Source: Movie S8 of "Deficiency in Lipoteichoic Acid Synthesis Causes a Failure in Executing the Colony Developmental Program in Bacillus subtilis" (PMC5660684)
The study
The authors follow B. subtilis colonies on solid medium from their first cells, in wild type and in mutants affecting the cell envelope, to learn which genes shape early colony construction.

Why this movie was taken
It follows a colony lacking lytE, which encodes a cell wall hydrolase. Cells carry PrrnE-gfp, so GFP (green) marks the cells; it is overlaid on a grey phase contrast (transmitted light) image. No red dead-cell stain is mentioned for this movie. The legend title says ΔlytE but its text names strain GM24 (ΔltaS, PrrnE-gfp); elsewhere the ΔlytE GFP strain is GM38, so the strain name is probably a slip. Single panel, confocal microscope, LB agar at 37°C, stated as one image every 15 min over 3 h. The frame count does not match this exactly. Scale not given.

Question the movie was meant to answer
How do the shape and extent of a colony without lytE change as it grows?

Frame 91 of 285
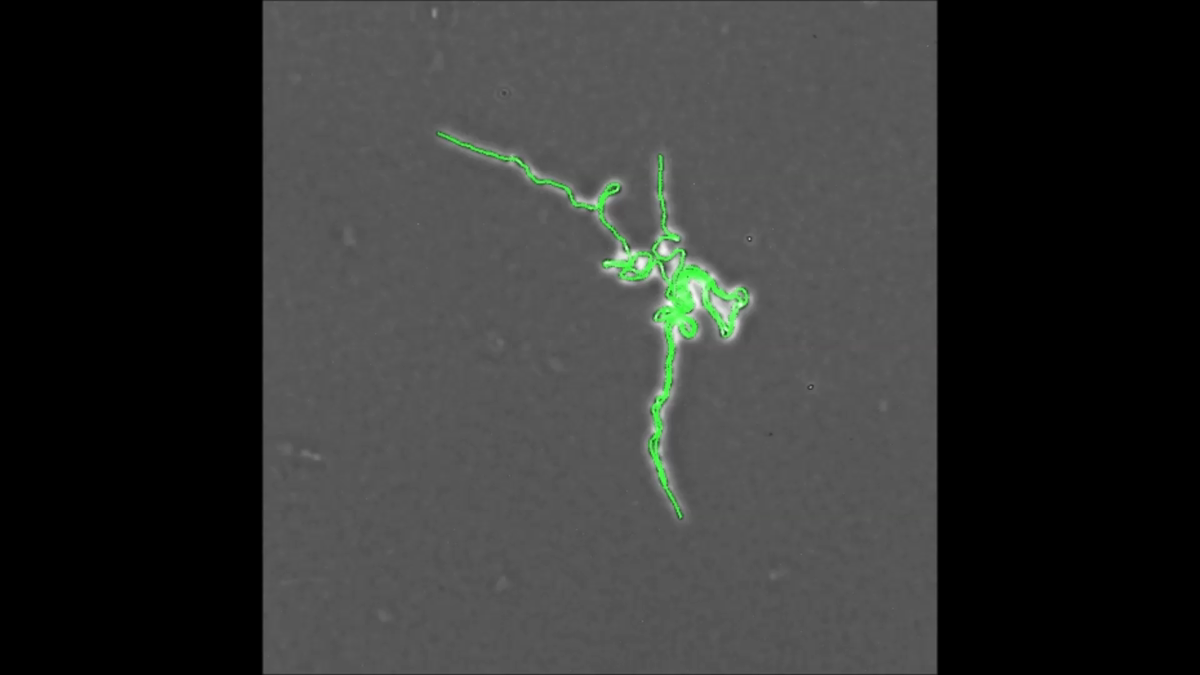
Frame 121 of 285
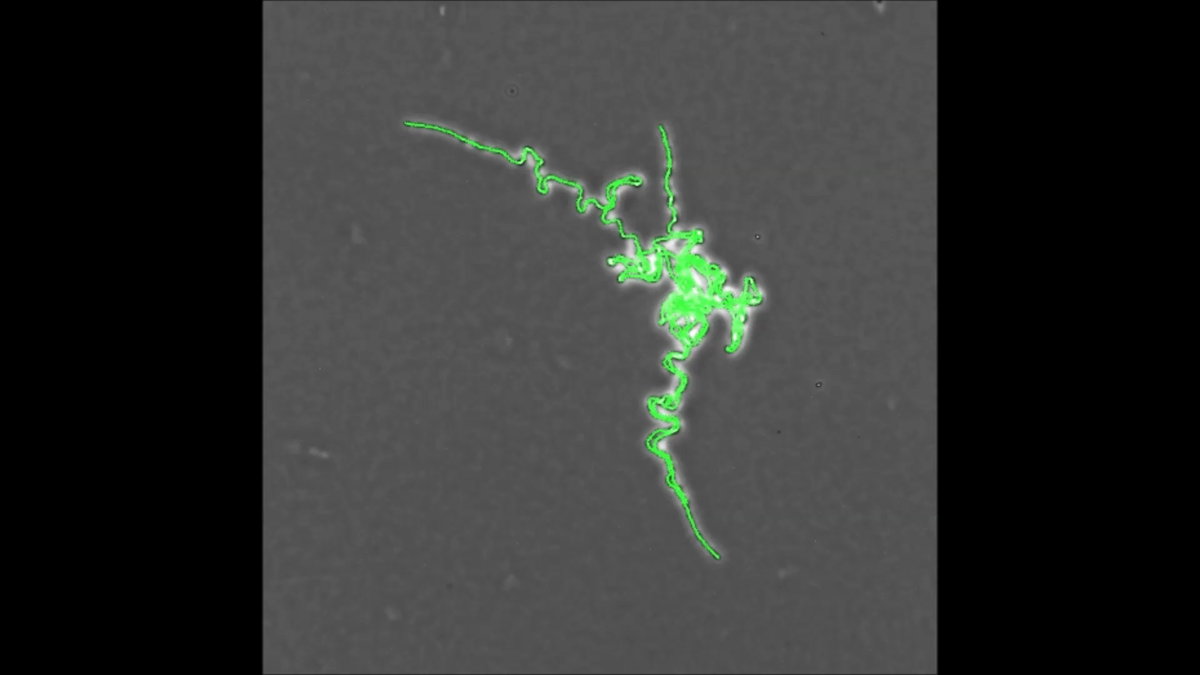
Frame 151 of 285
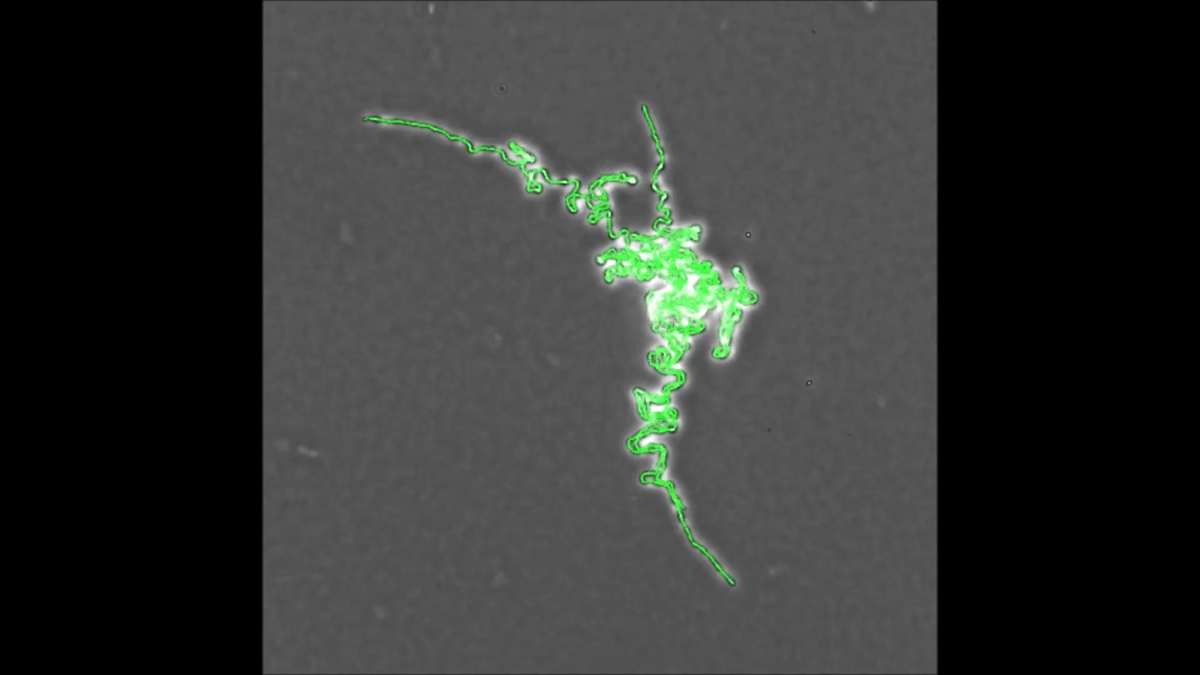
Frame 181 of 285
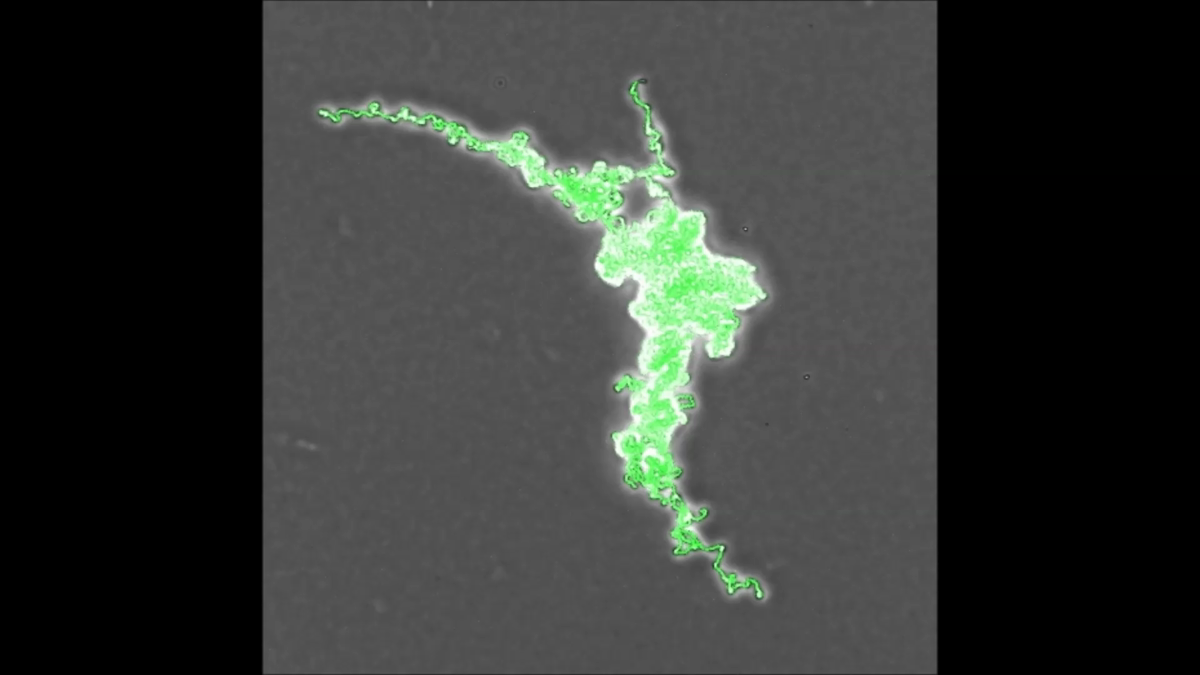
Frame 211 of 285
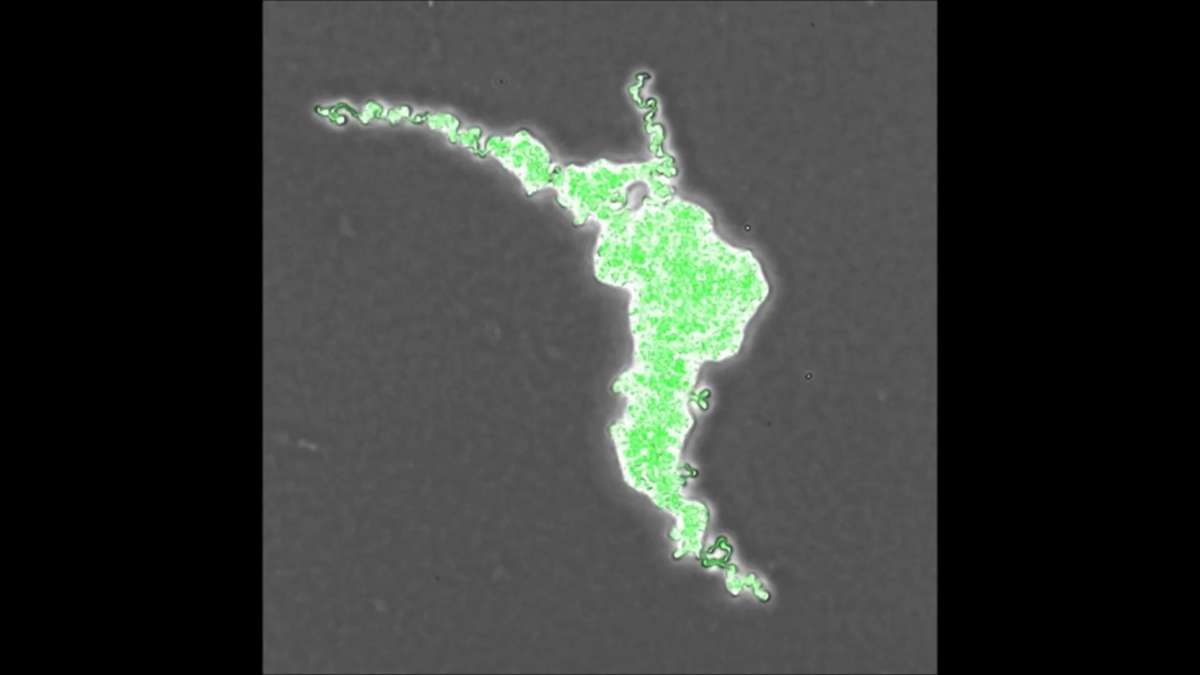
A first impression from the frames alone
Doubled-back fingers stop lengthening early and become fixed points while neighbouring strand keeps growing. Seen: the long arm's side finger, the downward finger of the core lobe and that lobe's outermost point keep nearly the same tip positions from about 121 to 165, while strand visibly multiplies around their bases. The core's widest points on both flanks move only a few percent of the field width from 121 to 241. The notes mention pinning for one finger only; here it seems general. Inference: uniform growth in both legs of a hairpin should drive its tip outward, so growth is probably fed back to the base, taken up by twisting or crossing of the legs, or locally slower. The final outline is then largely an envelope set by early folds and filled later, not just by the founder Y.

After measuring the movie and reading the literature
Folded chain loops lag behind free chain ends
In one young Bacillus colony lacking the wall enzyme LytE, three folded-back parts of the cell chains nearly stopped reaching outward while the three free chain ends still advanced, but most loops in a normal colony also lag, so this may not be special to the mutant.

A bacterial chain that folds back on itself makes a finger with two legs. If both legs grow and stay straight, the tip should move out. The first reader saw fingers in this deltalytE colony that hardly did. That holds, in a narrow form. The movie has only about 12 distinct images and drifts by up to about 18 px between them, so positions were registered. From frame 130 to 174, 3 of 3 folded tips advanced 4, 10 and 11 px, while 3 of 3 free ends advanced about 38, 64 and 71 px summed over two steps. The side finger's contour went 28, 45, 53, 51 px. Limits: the downward finger still moved at 130-148, the lobe never fully stops, and after 174 the free ends nearly stop too.

The side finger changes from a clean double strand to a crumpled stub of the same length, which suggests local buckling. Feeding growth back to the base may contribute: marked mid-arm cells in wild type end near the centre. Neither was tested here, since no cells are marked.

Is it a mutant trait? A hand-picked comparison says yes: 4 of 4 followed wild-type hairpins kept advancing. The unselected survey does not support it firmly. In Video2, 28 of 41 loop-tip steps advance less than 30% as far as the free arms; in this colony 21 of 28 do, or 18 of 21 after frame 130. Lagging loops are thus common in both, and only a minority of straight, zipped wild-type hairpins run out. I also withdraw my own reading that wild-type free arms slow: tracked in two dimensions they advance 57-88 px per image throughout.

The outline claim is half right. Early protrusions moved 13-19 px and most bays 24-36 px, so much of the final shape is filled in, but the core still widened by a third. Filling to borders drawn by the arms is already in the source introduction.

The source says deltalytE chains curl and coil instead of expanding, and Figure S5D appears to show this colony; no finger is measured. Friction-driven local buckling of B. subtilis chains and smaller, more folded loops in tasA are published. What remains is a measured case of a known kind in one colony. Several deltalytE and wild-type colonies, with every loop tracked and some cells marked, would be needed to say whether LytE matters.

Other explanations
1. Growth fed back to the base, about 25%, probably alongside buckling. For: strand multiplies at finger bases; in Video6/Figure 5B marked mid-arm cells end near the centre in wild type. Against: the side finger itself thickens. Not tested by marked cells here.
2. Geometry alone: a loop carries two strands and is attached at its base, so its tip lags a free end in any strain. For: most wild-type loops lag too. This overlaps the best reading and needs no mutant effect.
3. Slower growth or death in fingers, about 5-10%. For: the paper reports dead cells in the bulk of deltalytE colonies, and finger-box area rose little at 130>148. Against: green is kept and area rises again at 148>174. No death stain in this movie.
4. General late slowdown or growth in depth. For: all 3 free ends stall after 174. Against: fingers slow two to three images earlier.
5. A real mutant defect in finger straightening, about 10-15%. For: 0 of 3 fingers or lobes here versus 4 of 4 chosen wild-type hairpins keep going. Against: those were chosen because they could be followed, and the wider survey does not separate the strains.
6. Drift, repeats, saturation: corrected or unable to give still fingers beside moving arms. Whether the wild-type tips are closed hairpins is not proven at frame 330.

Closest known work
Nearest: PMC6533293 (opened, passages): B. subtilis chains on agarose buckle locally above a critical length set by surface friction; arms, edge circles and their tails buckle or split again. Same: buckling limits straight reach. Differs: 21 C, no lytE, no finger-versus-free-end measurement in the passages read.
PMC4403855 (opened, passages): loops at the edge of sliding colonies push themselves outward; tasA loops are smaller and more folded. Same: folding limits loop reach. Differs: millimetre bundles at 28 h, other genes and medium.
PMC5660684 (source, opened): same colony, general curling and failed extension.
PMC10653849, PMC7299342 (search openings only): LytE as a wall hydrolase. Mamou et al. 2016 not found by search.
What is left as new: only the numbers for three folded tips against three free ends in one deltalytE colony.

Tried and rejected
My own earlier claim that wild-type free arms slow while fingers speed up: rejected. It came from measuring curved arms along one axis; in two dimensions the wild-type ends keep advancing 57-75, 68-88 and 60-72 px per image, faster than the fingers. The claim that pinning is absent in wild type: rejected, since most wild-type loop tips lag. A strain-wide contrast: not established. Unregistered positions and the automatic speck check were unreliable. The deltalytE radial-reach measure in a check is contaminated by the arms and not used. Skeleton length fails once strands merge.

